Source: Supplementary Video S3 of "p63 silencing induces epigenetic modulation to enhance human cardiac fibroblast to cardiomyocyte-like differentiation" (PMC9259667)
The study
The authors test whether interfering with the epigenetic regulator p63 changes how adult human cardiac fibroblasts respond to cardiac reprogramming factors. Cells receive lentiviral vectors, and cardiac marker expression, calcium signals and mechanical behaviour are compared between treatments.

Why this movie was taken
It is one of three co-culture videos, one per treatment. Here the human fibroblasts received p63-TID (the p63 transactivation inhibitory domain, which binds HDAC1) plus Hand2 and Myocardin; the other videos show Gata4/Mef2c/Tbx5 (S1) and p63 shRNA plus Hand2/Myocardin (S2). One week after treatment the cells were re-plated at 1:10 onto untreated neonatal rat cardiomyocytes; functional results are reported after 4 weeks of co-culture. GFP (green) marks the treated human cells; the rat cells carry no GFP and are not labelled. Single panel, epifluorescence. Recordings were made at room temperature with field stimulation available; whether this clip was paced is not stated. No clock or scale bar; frame interval not given.

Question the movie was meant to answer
Do the GFP-positive human cells show any movement or change of shape over time, and if so, with what timing and in which cells?

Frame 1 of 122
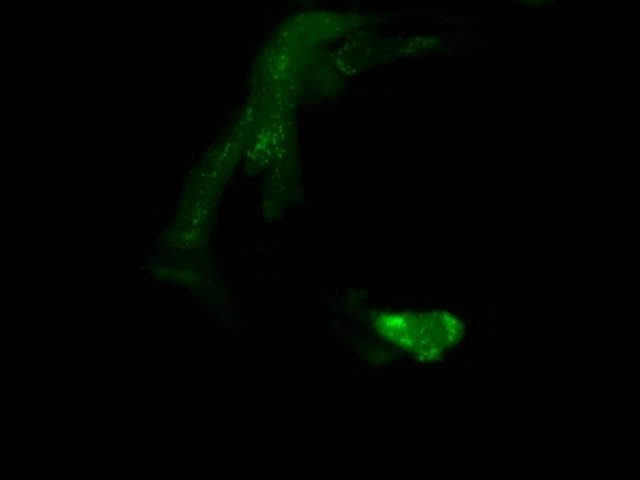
The system is a mixed culture in which GFP-marked human cardiac fibroblasts, given p63-TID plus Hand2 and Myocardin, live among unlabelled neonatal rat cardiomyocytes, so the dark space around them is probably occupied by beating muscle we cannot see. In cardiomyocytes, a depolarization opens L-type calcium channels, the calcium releases more from the sarcoplasmic reticulum, and sarcomeres shorten until calcium is pumped away. Fibroblasts lack organised sarcomeres and normally do not twitch. Hand2 and Myocardin drive cardiac and smooth-muscle genes, and the TID is meant to relieve p63-linked repression, perhaps by binding HDAC1. The movie asks whether treated cells move, but movement alone will not separate their own contraction from tugging by attached rat cells.

At this moment the human cells are spread and well attached. Several long, overlapping cells form a branched group, stretched as adherent fibroblast-lineage cells often are, while a separate, compact cell holds much more GFP, consistent with higher reporter expression or a thicker body. Bright granules pepper the cytoplasm of both, probably GFP or autofluorescent material in lysosomes; they will serve as internal strain markers. GFP shows no sarcomeres or calcium, and one frame cannot tell rest from contraction.

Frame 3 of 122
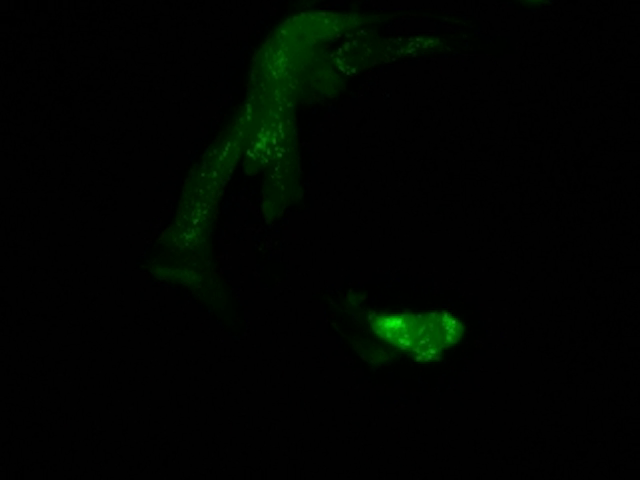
The human cells are already deforming together. The compact GFP-bright cell lengthens by roughly 2% within two frames: its end nearest the faint neighbouring GFP-positive material moves outward, its granules follow by less, and its far end moves by a little under half as much, so it slides and stretches at once. In the same two frames the broad bend of the long-cell group moves outward by a similar distance but in a different direction, while its splayed attached end hardly moves. Opposed directions and fixed parts rule out drift of the dish.

Uneven displacement like this means mechanical strain across both groups, probably too fast for crawling, though the frame interval is unknown. The cells could be relaxing from a shortened state, with their cytoskeleton recoiling as their own tension falls. Equally, unseen rat cardiomyocytes attached to them could be pulling them out as they shorten. A single displacement cannot separate these. Return and repetition would support a beat, but even that would not show which cell makes the force.

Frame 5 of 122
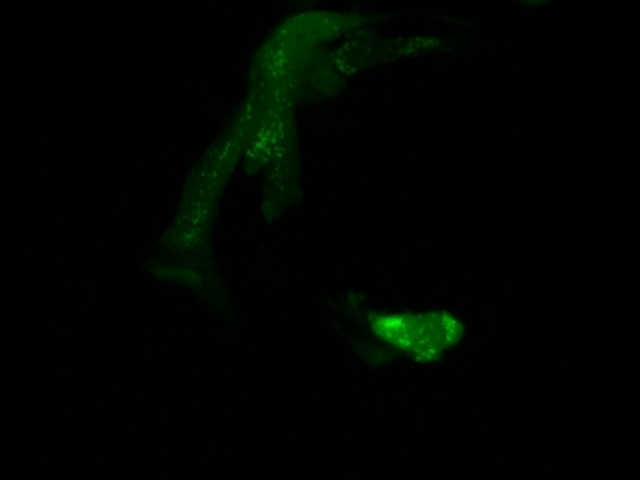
The human cells finish their outward movement and come to rest. Between frames 3 and 5 the compact GFP-bright cell completes about the last sixth of its lengthening stroke, with its outer end and granules moving slightly further out. The bend of the long-cell group completes nearly a third of its own stroke in the same direction as before, and its granules stay sharp enough to follow. Nothing has reversed.

A stroke that decelerates to a stop fits a mechanical event settling at a balance between elastic cytoskeleton, adhesions and neighbouring tension, and not steady crawling or drift, which would continue. The long cells have more of their stroke still to run at frame 3, so they may trail the compact cell slightly, but one stroke at this sampling is weak evidence.

The stop could be rest after a twitch, or the held peak of a pull by unseen rat cells. Without a frame interval or a full cycle these cannot be told apart.

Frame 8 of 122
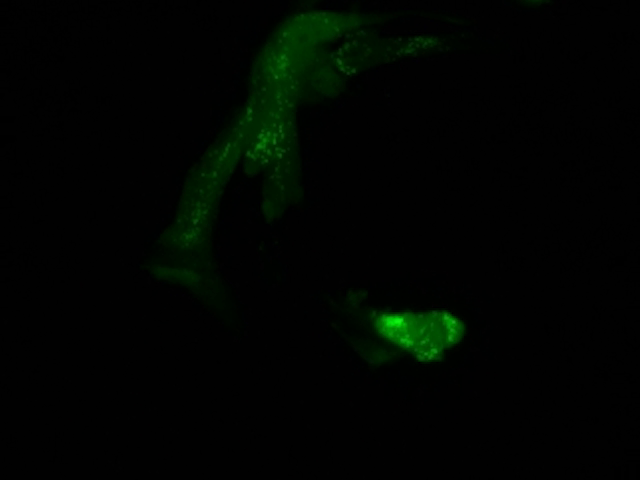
Both groups of human cells now reverse together. After a hold to frame 6, the compact GFP-bright cell draws its outer end back toward the body, its inner granules follow by less, and its far end moves in the same direction by somewhat under half as much. Most of the cell is therefore carried along while its length falls by about 2%. The deformation is reversible, which fits a beat better than crawling.

The long cells take part fully. Their bend moves inward about as far as the compact cell's outer end, in a different direction, so the stretches from bend to blunt free end and from bend to tapered process each shorten by about 2%. The splayed attached end shifts slightly the other way, as if stretched in series. By frame 7 the compact cell has covered more of its stroke than the bend has.

Near-simultaneous shortening suggests a shared trigger, perhaps one excitation wave or stimulus reaching the unseen rat muscle, with or without gap-junction coupling to the human cells. Shortening could come from the human cells' own actomyosin or from rat cells dragging them. The faint GFP-positive neighbour also moves clearly, so the load is shared.

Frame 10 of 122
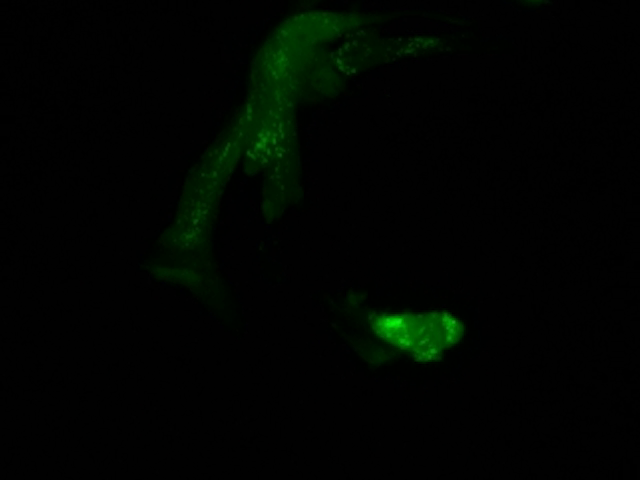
The human cells lengthen again, completing most of one shorten-and-recover cycle. By frame 10 the compact GFP-bright cell has run about two thirds of its outward stroke: its outer end moves back toward the faint neighbour, the bright patch follows, and the far end returns too, by somewhat under half as much. The same gradient in both directions suggests the cell deforms elastically while being carried, with the firmer hold on the far side but no fixed anchor there.

The bend of the long-cell group swings back out over the same frames, by a similar fraction of its stroke, so both groups share a rhythm and not just a single jolt.

The cells spent about three frames in the short state after about four in the long one. That difference is too small at this sampling to say which is rest. If short is the twitch peak, recovery would follow calcium reuptake and cross-bridge detachment in whichever cells contract; if long is the peak, rat muscle would be stretching the human cells and elastic recoil would bring them back.

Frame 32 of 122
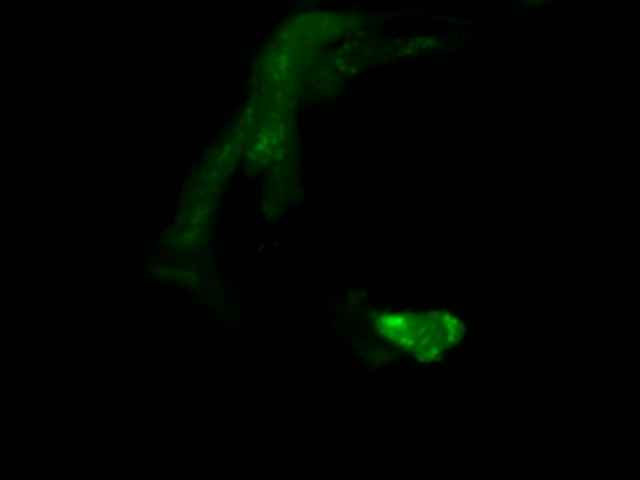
The human cells keep beating together, and the interval is growing. The compact GFP-bright cell draws inward near frames 14, 21 and 30, ending short in the current frame, so its spacing stretches from about seven frames to about nine. Stroke size and resting shape hold steady, so it is neither crawling nor progressively shortening.

Repeated cycles fit excitation by a pacemaking rat cell, with calcium release and reuptake setting each twitch, though neither is visible. Cultured cardiomyocyte sheets beat spontaneously with variable intervals (PMC9541716), so a drifting rate is plausible. Constant-rate field pacing with every beat captured fits less well, but the sampling is coarse, only about four to six distinct images per cycle.

The long cells' bend makes the same number of strokes, each just after the compact cell's and by less than one frame. Their granules look softer now, probably from focus or compression, but the bend's edge still moves as far as before. The faint GFP-positive neighbour moves with every stroke. Human cells could be pulling one another, or rat muscle could be carrying them all.

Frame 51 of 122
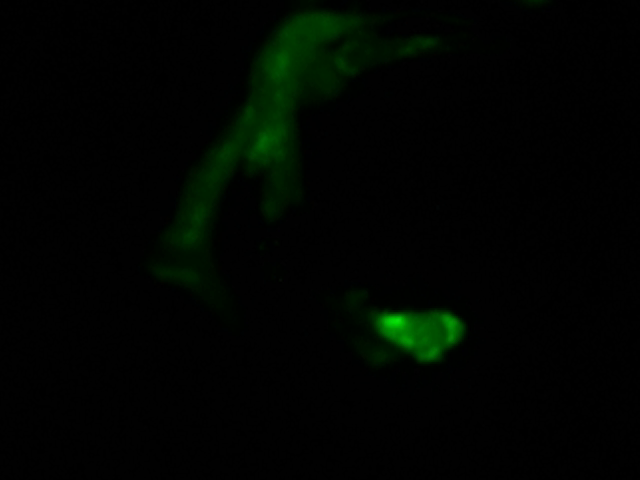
Both groups of human cells are still cycling with no visible fatigue, creep or detachment, and the rhythm has slowed further. The compact GFP-bright cell draws inward near frames 39 and 50, about nine to eleven frames apart against seven at the start. Stroke size is unchanged, so its anchorage and elasticity have probably not changed; the timing has.

Whatever provides the force must reset each cycle, which in cardiac muscle requires calcium removal and ATP-driven cross-bridge cycling. Most of the added time is spent in the compact cell's short state, which now lasts about five to six frames, no less than the long state. When a heart slows, the rest phase usually grows most, so this hints that short could be rest and long a passive stretch by rat muscle. Simultaneous shortening of separate human cells argues the other way, so neither is settled.

The bend of the long cells still moves in and out with the compact cell and trails it slightly, although blurred granules hide finer strain. The faint neighbour moves with both, so all remain mechanically or electrically linked.

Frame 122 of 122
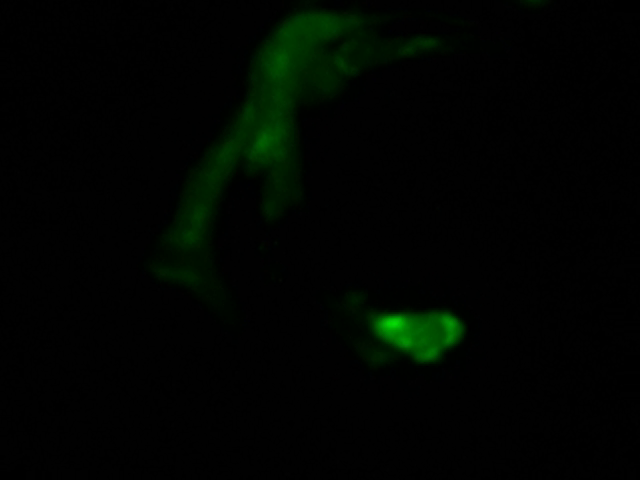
The human cells complete the recorded rhythm by frame 67, and what follows is the same recording again. The compact GFP-bright cell lengthens by frame 56, shortens from about frame 59 and lengthens once more by frame 67, at about ten to eleven frames per cycle. At frame 68 it jumps to the short state in one frame, and frames 68 to 122 then replay frames 1 to 55, with the same sequence of shapes and intervals. The last outward stroke is therefore the one at frame 55, and the apparent quickening near frame 68 is a splice, not an extra beat.

Within the real recording the inward and outward strokes each take about two distinct images, so their speeds cannot reveal which is active. The far end keeps moving by somewhat under half as much as the outer end.

The long cells' bend and the faint neighbour move with the compact cell to the end of the real recording, and attachments hold. The movie therefore shows shared, rhythmic movement in several human cells, but not that any of them generates the force.

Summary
The GFP-marked human cells adhere among unlabelled rat cardiomyocytes, so whatever moves them could be their own contraction or traction from unseen muscle. In either case the likely driver is electrical excitation, calcium release and reuptake, and myosin cycling, none of which is visible here. The compact GFP-bright cell starts short, lengthens by frame 5, shortens by frame 8 and is most of the way back by frame 10. It makes eight outward strokes in 67 frames. Frames 68 to 122 replay frames 1 to 55, so they add no new beats. Intervals lengthen from about seven frames to about ten or eleven while stroke size holds. The bend of the long-cell group moves as far, at nearly the same moment and in a different direction, so the dish is not drifting. Both groups shorten by about 2% together, and the splayed attached end of the long cells moves least. Neither shape can be assigned securely as rest or twitch peak.

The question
Answered for movement, not for its cause. The compact cell, the long cells and the faint GFP-positive neighbour all move repeatedly and reversibly, in step to within about a frame, through the whole 67-frame recording. Real beat rate is unknown: the frame interval is missing, and only about four to six distinct images cover each cycle. In the companion videos, GFP cells given Gata4/Mef2c/Tbx5 stay still, whereas those given p63 shRNA plus Hand2/Myocardin move rhythmically. The still video also shows no beating in its faint unlabelled cells, so it does not exclude passive movement here. The authors describe the S3 cells as contracting in synchrony with surrounding rat cells, but the rat cells cannot be seen in this channel. The movie does not show whether human cells generate force, whether pacing drives it, or whether p63-TID caused it; those need calcium recording, labelled rat cells, and GFP-only cells plated on muscle seen to beat.

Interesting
The slowing is gradual. It could reflect a drifting rat pacemaker, since cultured cardiomyocyte sheets beat with variable intervals (PMC9541716), and it fits poorly with constant-rate pacing in which every stimulus is captured. I am fairly confident of the lengthening in frames, but uneven frame capture or too-slow sampling could mimic it. Timestamped raw recordings with voltage imaging would test this.

The long cells trail the compact cell by less than a frame in most strokes, in both directions. Excitation could reach the compact cell's side first, or the long cells could be softer or more loosely linked. Myofibroblasts can couple to neonatal rat cardiomyocytes through connexin 43 (PMC10920281), so an electrical link is possible but not shown. Faster imaging with a gap-junction blocker would separate these.

Which shape is the twitch remains open. Shortening of both groups together favours active contraction in the short state, by human cells or by muscle attached beneath them. Growth of the compact cell's short phase as the rhythm slows favours that state as rest, with human cells stretched by contracting neighbours. Laser severing of contacts or traction-force imaging would decide. Fusion with a rat cell is also possible; in a mesenchymal cell co-culture it occurred in under 1% of cells after five days (PMC5720736), so it is an unlikely explanation for several moving cells at once, though this culture ran much longer.

